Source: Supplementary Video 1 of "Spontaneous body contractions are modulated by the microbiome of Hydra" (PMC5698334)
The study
The authors film single polyps of the freshwater cnidarian Hydra vulgaris (strain AEP) and ask whether the bacteria living on the animal have any bearing on its spontaneous behaviour. They compare polyps with their normal bacteria, germ-free polyps and recolonised polyps.

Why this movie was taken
It is the example of the behaviour of an undisturbed animal. The text indicates a control polyp with its normal bacteria, though the video legend does not state the treatment. One whole polyp, without bud or gonads, is filmed in a single panel on a concave glass slide in hydra medium at 18 °C, adapted to light overnight, under dim white light through a binocular microscope (65x). There is no fluorescent marker; the colours are those of the camera image and their meaning is not explained. The body is a tubular column with an apical head and a basal foot. Recordings in the study took one frame every 3 s; whether this 256-frame file keeps that interval is not stated. No clock or scale bar is visible.

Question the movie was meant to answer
What does the body column of an undisturbed polyp do over time without any external stimulus?

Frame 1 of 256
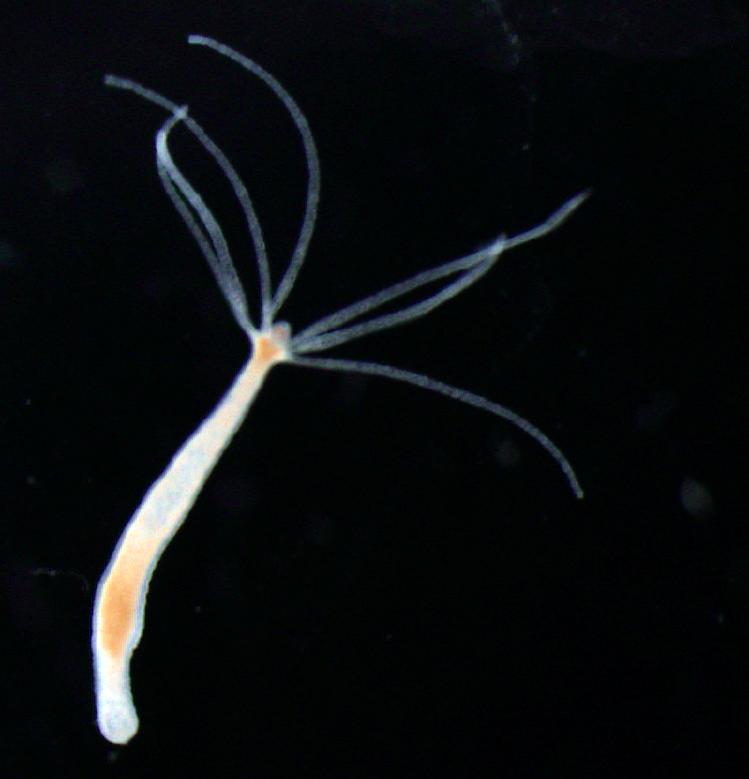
This polyp is essentially a two-layered muscular tube closed around a water-filled gut. From other work on Hydra, the ectodermal epithelial cells carry contractile fibres running lengthwise and the endodermal cells carry fibres running around the column, with the elastic mesoglea between them. Ectodermal contraction shortens the animal. Relaxation, the circular fibres and fluid pressure in the gut lengthen it again. A diffuse nerve net coordinates this, and bursts of electrical pulses spreading through the epithelium accompany full-body contractions. Because nothing touches or feeds the polyp, any shortening of the column should arise from this internal pacemaking, the activity the study asks whether resident bacteria influence.

At present the animal is relaxed and extended: the column is long and slender, gently bent, and narrows beneath the head, while roughly seven thin tentacles spread outward from around the conical hypostome, none balled up. A paler ectodermal sheath borders the denser interior. The strongly tinted lower gastric region and head probably hold pigment from earlier meals, in endodermal cells or the gut; the pale stalk and rounded basal disc lack it. One frame cannot show whether the disc is anchored or when the polyp last contracted, so this posture is the baseline.

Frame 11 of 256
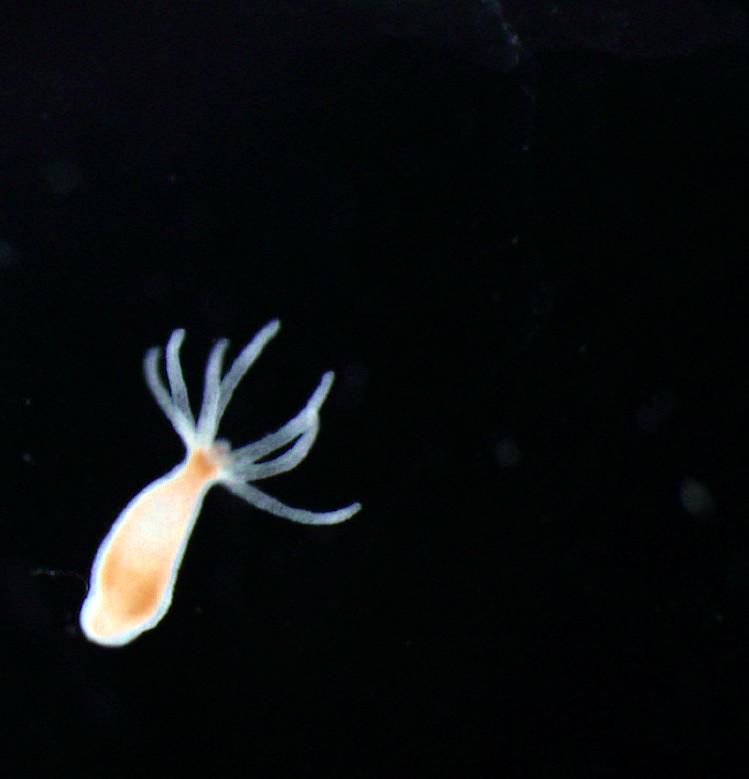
The polyp goes through a full-body contraction with no stimulus. The tentacles begin first and out of step: several are already shorter by frames 3 to 6, while the one lowest beside the head stays long until about frame 6 and one upper tentacle until about frame 8. The column is still lengthening meanwhile, by nearly a tenth up to frame 5, so tentacle ectoderm starts pulling while column ectoderm is still relaxed. Between frames 6 and 11 the column collapses to about half its starting length and thickens markedly, in roughly 15 s at the 3 s interval.

The ectodermal cells are probably pulling on their lengthwise fibres along the whole column, driven by a contraction burst; the pulses themselves are not visible here. The column widens as it shortens because gut water and tissue volume are largely retained. The neck below the head stays narrow. The early tentacle shortening fits known partly independent tentacle pacemakers better than simple recruitment ahead of the column.

Head and foot move toward each other, so the basal disc is not firmly anchored, which settles the earlier doubt. The frames do not show whether the contraction is finished.

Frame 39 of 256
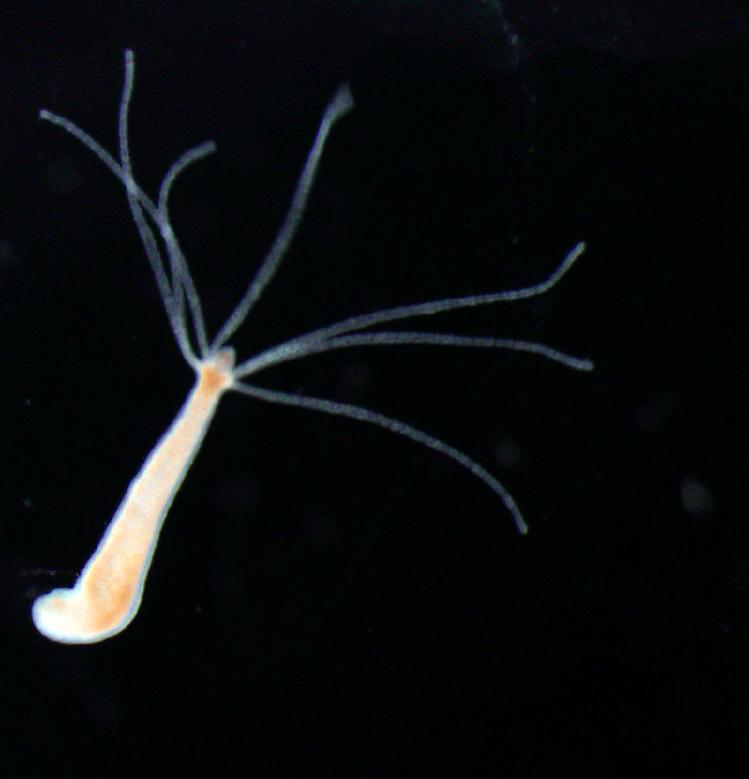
The polyp completes the contraction and then re-extends, so this interval holds the peak and much of the recovery. By frame 16 the neck has been drawn into a nearly round body, which shows that shortening involves the whole column. The body still tightens by almost another fifth until about frame 22 and is most compact between frames 22 and 25, probably because repeated pulses keep adding tension in the ectodermal fibres.

The tentacles recover first: they are clearly longer and thinner at frame 25 while the column is still a ball. Their ectoderm therefore relaxes separately from the column's; gut fluid pushed into their hollow cores may help. Between frames 25 and 39 the neck re-forms and the column lengthens more than twofold as it narrows, over roughly 40 s at the 3 s interval. Ectodermal relaxation, mesoglea recoil and endodermal circular contraction probably combine here.

Extension is uneven. The pale base pushes out first, between frames 26 and 30, and then stays short, thick and bent while the upper column slims. From frame 30 the head does most of the moving, so the foot at least rests against something.

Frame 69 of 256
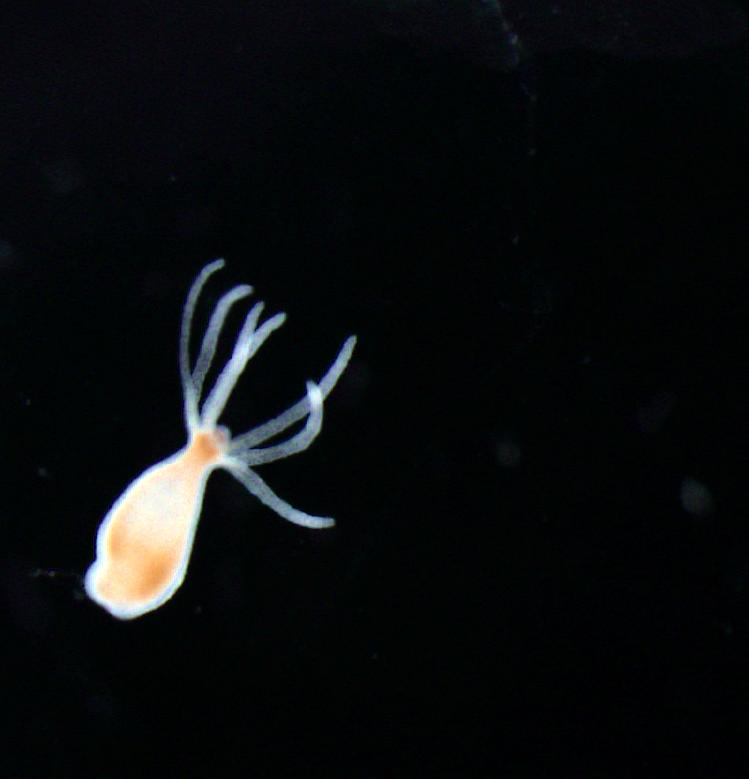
The polyp finishes extending, makes a brief partial contraction, recovers, and then starts a second unprompted full-body contraction. The column lengthens by about a quarter to frame 52. It then loses some 20% of its length by frame 56, about 12 s at the 3 s interval, and regains nearly all of it by frame 63. By frame 69 it has shortened to about half and swollen in the gastric region. The weak pull probably reflects a burst that lapsed before it built up; it also drew the foot in and partly opened its hook, so it reached the whole column. The two full collapses start about 58 frames apart, or nearly 3 min, compatible with an internal pacemaker, but the extra weak pull means the drive is not a simple metronome.

Several tentacles shorten by frame 44 and re-lengthen by frame 49 while the column is still extending. This favours partly independent tentacle control over simple recruitment. The lowest tentacle shortens just before the partial pull and re-lengthens as the others shorten ahead of the full collapse, staying long until after frame 64.

A translucent patch becomes prominent below the narrow neck as the column shortens at frames 53 to 55, probably gut fluid displaced there and bulging the wall. During the full collapse the head travels farther than the foot, consistent with weak basal adhesion.

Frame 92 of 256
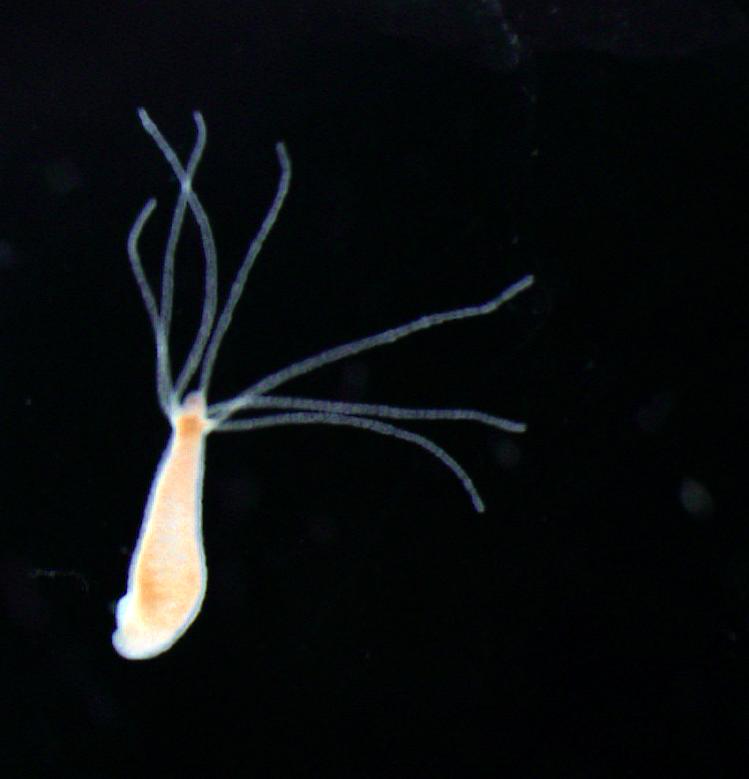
The polyp completes its second contraction and quickly re-extends, repeating the first cycle. By frame 77 the ectodermal cells have drawn the neck into the body. The column then stays a ball through frame 84, so the hold is about as long as before, probably sustained by repeated pulses. The repeat without any stimulus strengthens the case for an internal pacemaker, though two cycles cannot define its rhythm.

The tentacles again recover first, with some lengthening by frame 84 while the column is still round. Tentacle ectoderm probably relaxes before column ectoderm, with fluid helping to inflate the hollow cores. The column then roughly doubles in length by frame 92, about 24 s at the 3 s interval, and slims from the neck down, probably through ectodermal relaxation, mesoglea recoil and endodermal squeeze.

At first the pale basal end pushes out while the head barely advances; the head then moves farther. This weakens the earlier idea of a resting foot: the disc slides, and it remains bent.

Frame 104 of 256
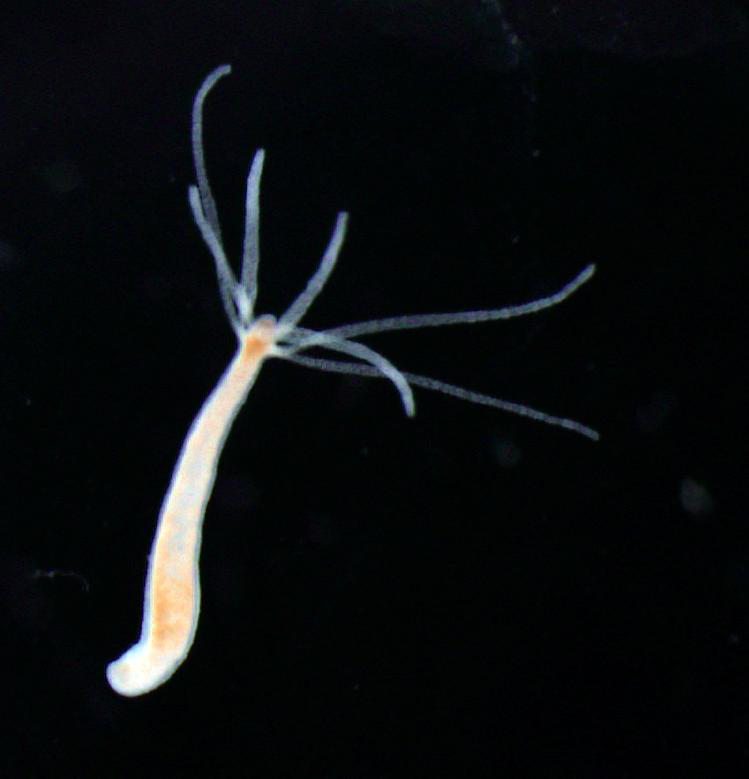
The polyp keeps re-extending after its second contraction while its tentacles contract one or a few at a time. The column lengthens by about half, over roughly 36 s at the 3 s interval, and slims along most of its length. Ectodermal relaxation and endodermal circular squeeze probably continue together. A paler mid-column patch fits thinning walls over gut fluid.

One tentacle shortens by about a third between frames 94 and 98, then re-lengthens. A neighbour on the opposite side of the head also shortens by frame 98, and others follow by frame 102, while the lowest stays long throughout. Shortened tentacles are thicker and brighter, as expected when lengthwise ectodermal fibres pack the same tissue into less length. Because the column extends throughout, tentacle ectoderm is evidently driven locally, and tentacle shortening alone is not a reliable herald of a full-body contraction.

The head advances about three times as far as the foot, which shifts slightly and stays bent, so the basal disc probably offers some resistance here.

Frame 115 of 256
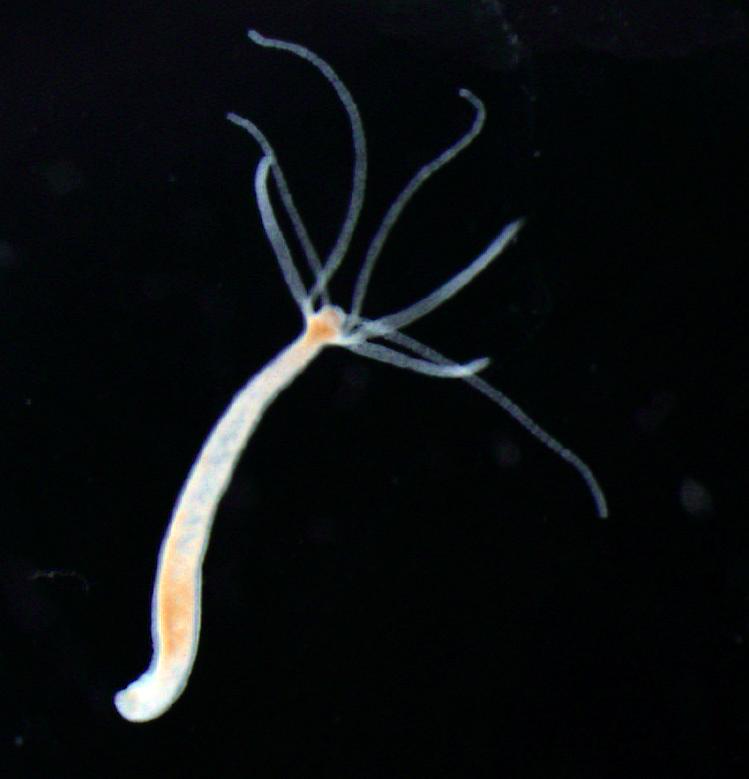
The polyp keeps lengthening while two sets of tentacles swap states around the same head. Four tentacles that were short re-lengthen and thin by about frame 111, whereas the three longest, including the lowest that had stayed extended, then shorten. Most of this shortening happens after frame 111, within about 12 s at the 3 s interval. Their near-simultaneous pull suggests a shared but incomplete drive, probably passing through the nerve net around the mouth. Those just relaxed may be refractory, which is a guess.

The column does not join in: it gains roughly 15% in length, and the mottled, translucent middle fits walls still thinning over gut fluid. This supports separate control of tentacle and column ectoderm, though the frames cannot say whether a third contraction is imminent.

The head also swings sideways as the column arches, probably through unequal ectodermal tone between its flanks. The foot slides backward about half as far as the head advances along the body axis, so it resists less than it seemed to.

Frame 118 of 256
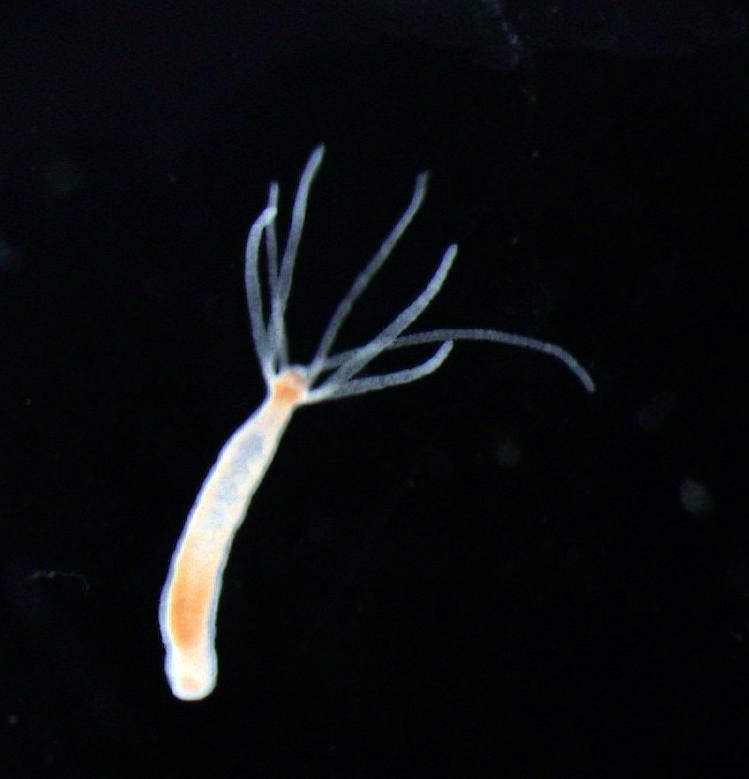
The polyp begins a third unprompted full-body contraction, answering the doubt left at frame 115. The column loses roughly a quarter of its length and widens, within about 9 s at the 3 s interval. Full collapses now begin near frames 6, 64 and 115, a fairly even spacing of 58 and then about 51 frames. This supports the pacemaker reading, although the partial pull at frames 52 to 56 shows that weaker drives can fall in between.

The bent basal end straightens first, by frame 116, as if tension in the lengthwise ectodermal fibres aligns a weakly held foot with the column. Calcium imaging in other Hydra found that a separate circuit in the stalk fires first at the onset of a contraction burst [PMC8144215], which would fit. Head and foot then draw together. The clear patch below the still narrow neck broadens, probably because gut fluid is displaced there and distends the wall.

The longer upper tentacles shorten with the column, while the two already thick ones barely change. The tentacle pull before frame 115 may therefore have been a prelude this time. All the tentacles also swing forward, perhaps because water drag trails them behind the retracting head.

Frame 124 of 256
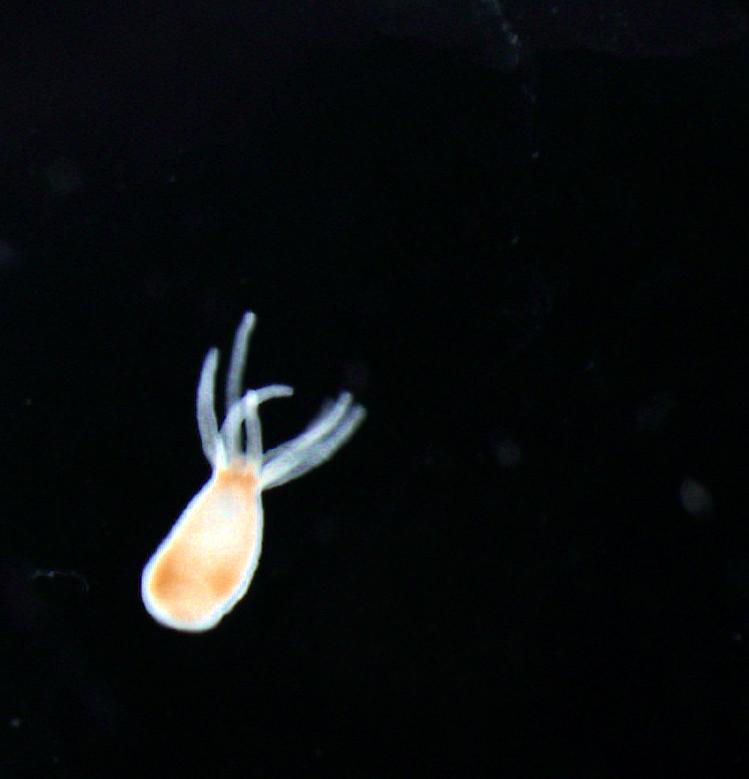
The polyp carries its third full-body contraction most of the way to a ball: the column loses about another half of its length in roughly 18 s at the 3 s interval. It shortens at every step and fastest after frame 122, which suggests that repeated pulses keep adding tension in the lengthwise ectodermal fibres.

The base is absorbed first. The pale foot merges into the swelling lower body by about frame 123, while the neck stays narrow until the last step. The resulting pear shape suggests that gut fluid is retained and collects mainly in the lower half. The clear patch below the neck fades as the wall probably thickens, so fluid displacement there was at most an early phase. The pigmented band splits into two flank patches, possibly endoderm pushed aside as the foot telescopes inward.

The longest tentacle loses nearly half its reach between frames 119 and 120, and the others shorten more gradually, so tentacle recruitment remains uneven even during a whole-body contraction. Head and foot both travel, the head farther.

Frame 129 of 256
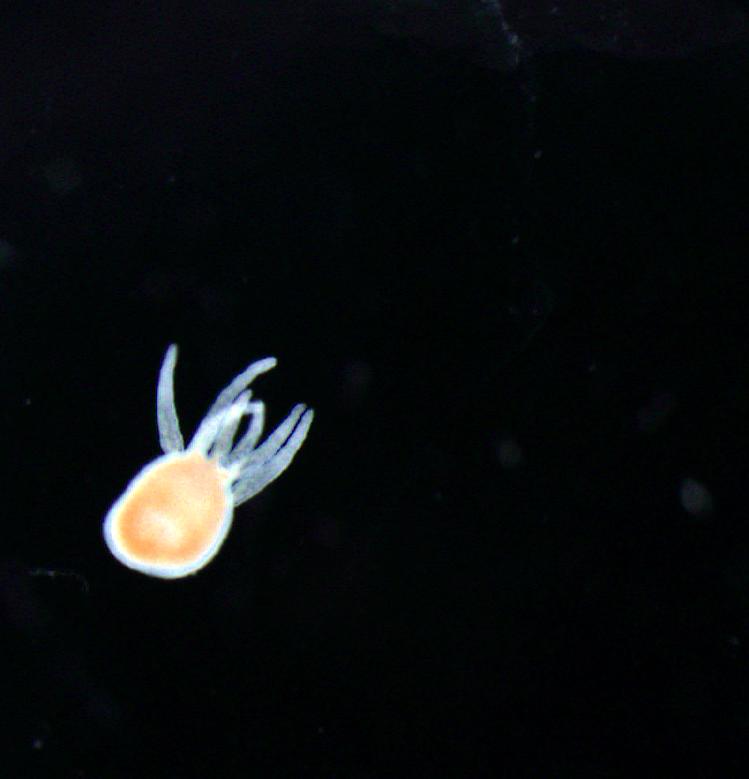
The polyp finishes drawing its column into a ball, completing the third contraction. The column loses another quarter or so of its length. It pauses between about frames 125 and 126, then most of the shortening comes from frame 126 to 129 as the neck's slope is taken up into a rounded shoulder beneath the tentacles. The pause and renewed pull suggest that further pulses are still adding tension in the lengthwise ectodermal fibres, against packed tissue and gut fluid. From the onset near frame 115, the ball takes about 12 to 14 frames to form, similar to the first cycle.

By frame 127 the two flank pigment patches have become a ring around a pale centre in the lower body. This fits the pale foot being telescoped into the pigmented gastric region, though light passing through clear gut fluid could look similar.

The base now travels farther than the head, and from frame 126 both also shift sideways together, so the basal disc gives little anchorage. The longest tentacle shortens further while others hardly change in length, so tentacle tone remains uneven. No re-extension is visible yet.

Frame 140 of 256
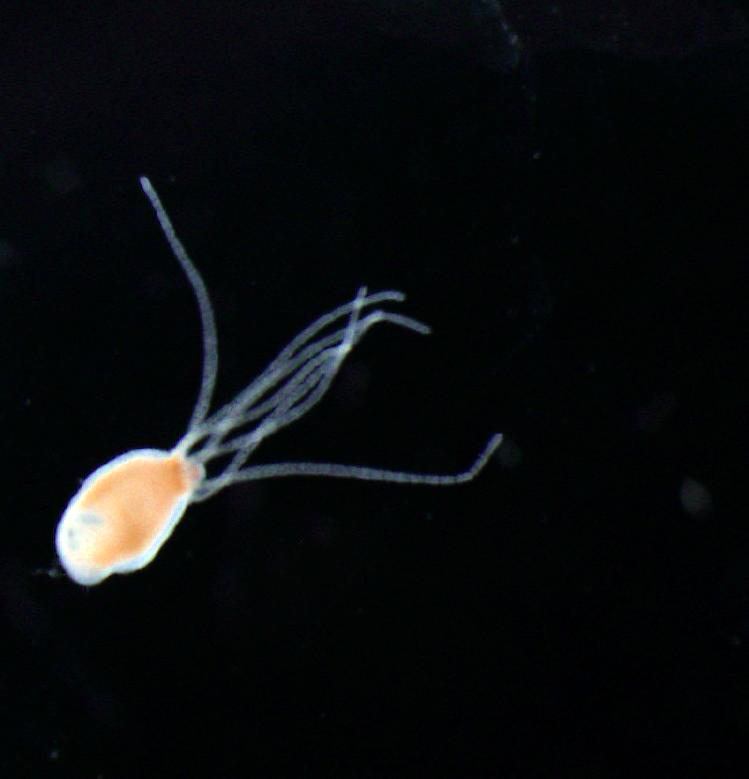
The polyp holds its third ball and then starts to relax, tentacles first as in both earlier cycles. The tentacles lengthen slightly by frame 133, then fast to about frame 138, and the two outermost end roughly 2.5 to 3 times longer and much thinner. Unlike in the scattered shortenings between contractions, all of them extend together, so the contraction drive probably lifts from the whole ring at once. Column ectoderm apparently stays tense longer: the body is still round at frame 136 and becomes oval only by frame 140, as the mouth cone re-emerges.

The base leads column recovery. It slides outward while the head stays nearly in place or slips back slightly, as early in the second recovery. The pale centre seen inside the pigmented ring moves to the basal end and merges with the emerging pale tissue. This favours a telescoped foot now unfolding, though the body rolling could contribute. Dark spots in that pale base may be clear gut fluid, which is a guess.

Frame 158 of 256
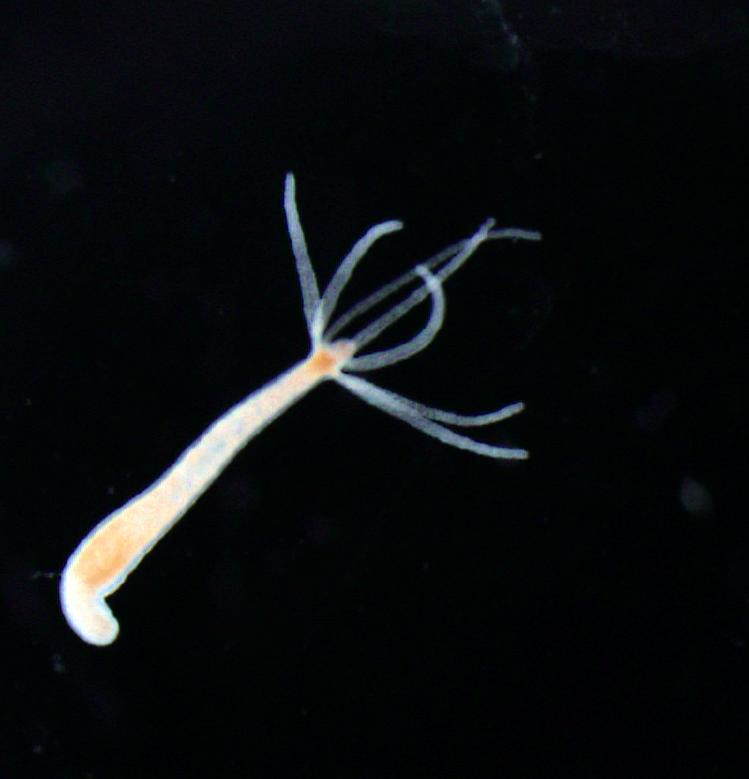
The polyp re-extends from its third ball, and its tentacles then contract in relays while the column continues to lengthen. From foot to head the column more than doubles within about 54 s at the 3 s interval, fastest early on and slower later, as expected if relaxing ectoderm and endodermal squeeze approach the limit of wall stretch. Base and head separate about equally until frame 143, after which the head does most of the moving. The upper column slims first, the lower gastric region stays broad, and the pale foot unfolds into a sideways hook.

The dark spots in the base are gone by frame 143, and a translucent patch develops in the mid-column. Gut fluid moving headward could explain both, though wall thinning may suffice.

From about frame 152, five of the seven tentacles shorten and thicken: the upper ones first, then the lower pair after frame 155, losing some 40%. Two remain long and thin. The drive therefore seems to recruit tentacles in turn without engaging column ectoderm; whether it precedes a fourth contraction is unclear.

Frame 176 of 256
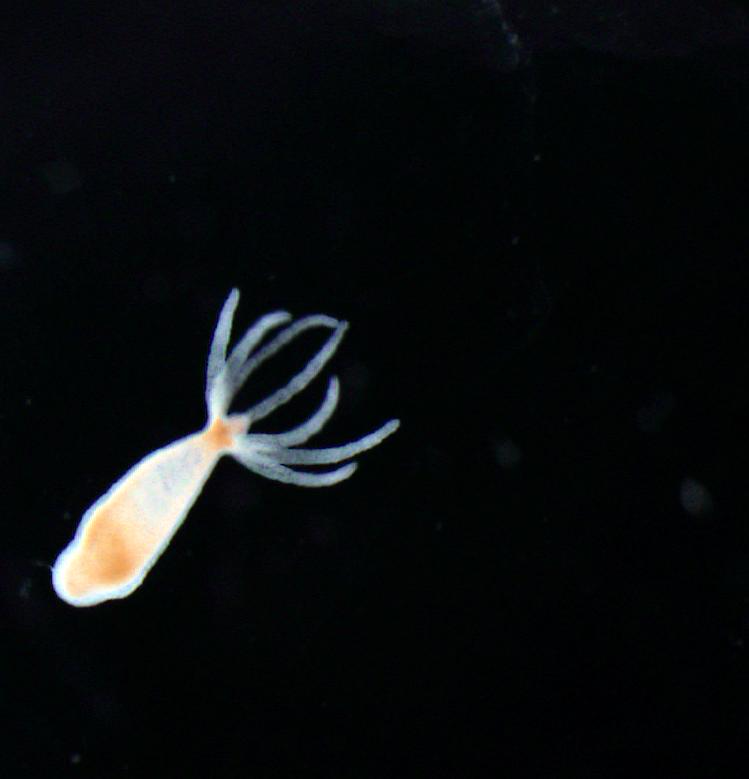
The polyp relaxes its shortened tentacles, lengthens its column a little more, and then starts a fourth unprompted full-body contraction. Onset is near frame 166, about 51 frames after the third, so the pacemaker reading gains another fairly regular interval. The tentacle relay before frame 158 was no immediate trigger: the uppermost tentacle re-lengthens by over half by frame 164, while several neighbours shorten in exchange.

The bent foot straightens by frame 170, as in the third cycle, presumably under rising lengthwise ectodermal tension. The column loses over 40% of its length between frames 167 and 176, roughly 27 s at the 3 s interval, fastest at first. The uppermost tentacle collapses only after frame 170 and the lowest shortens last, so tentacles follow as well as precede the column.

The head travels farther than the foot. The lower body swells while the neck stays narrow, and the clear patch broadens below it, consistent with retained gut fluid distending the wall. The ball has not yet formed.

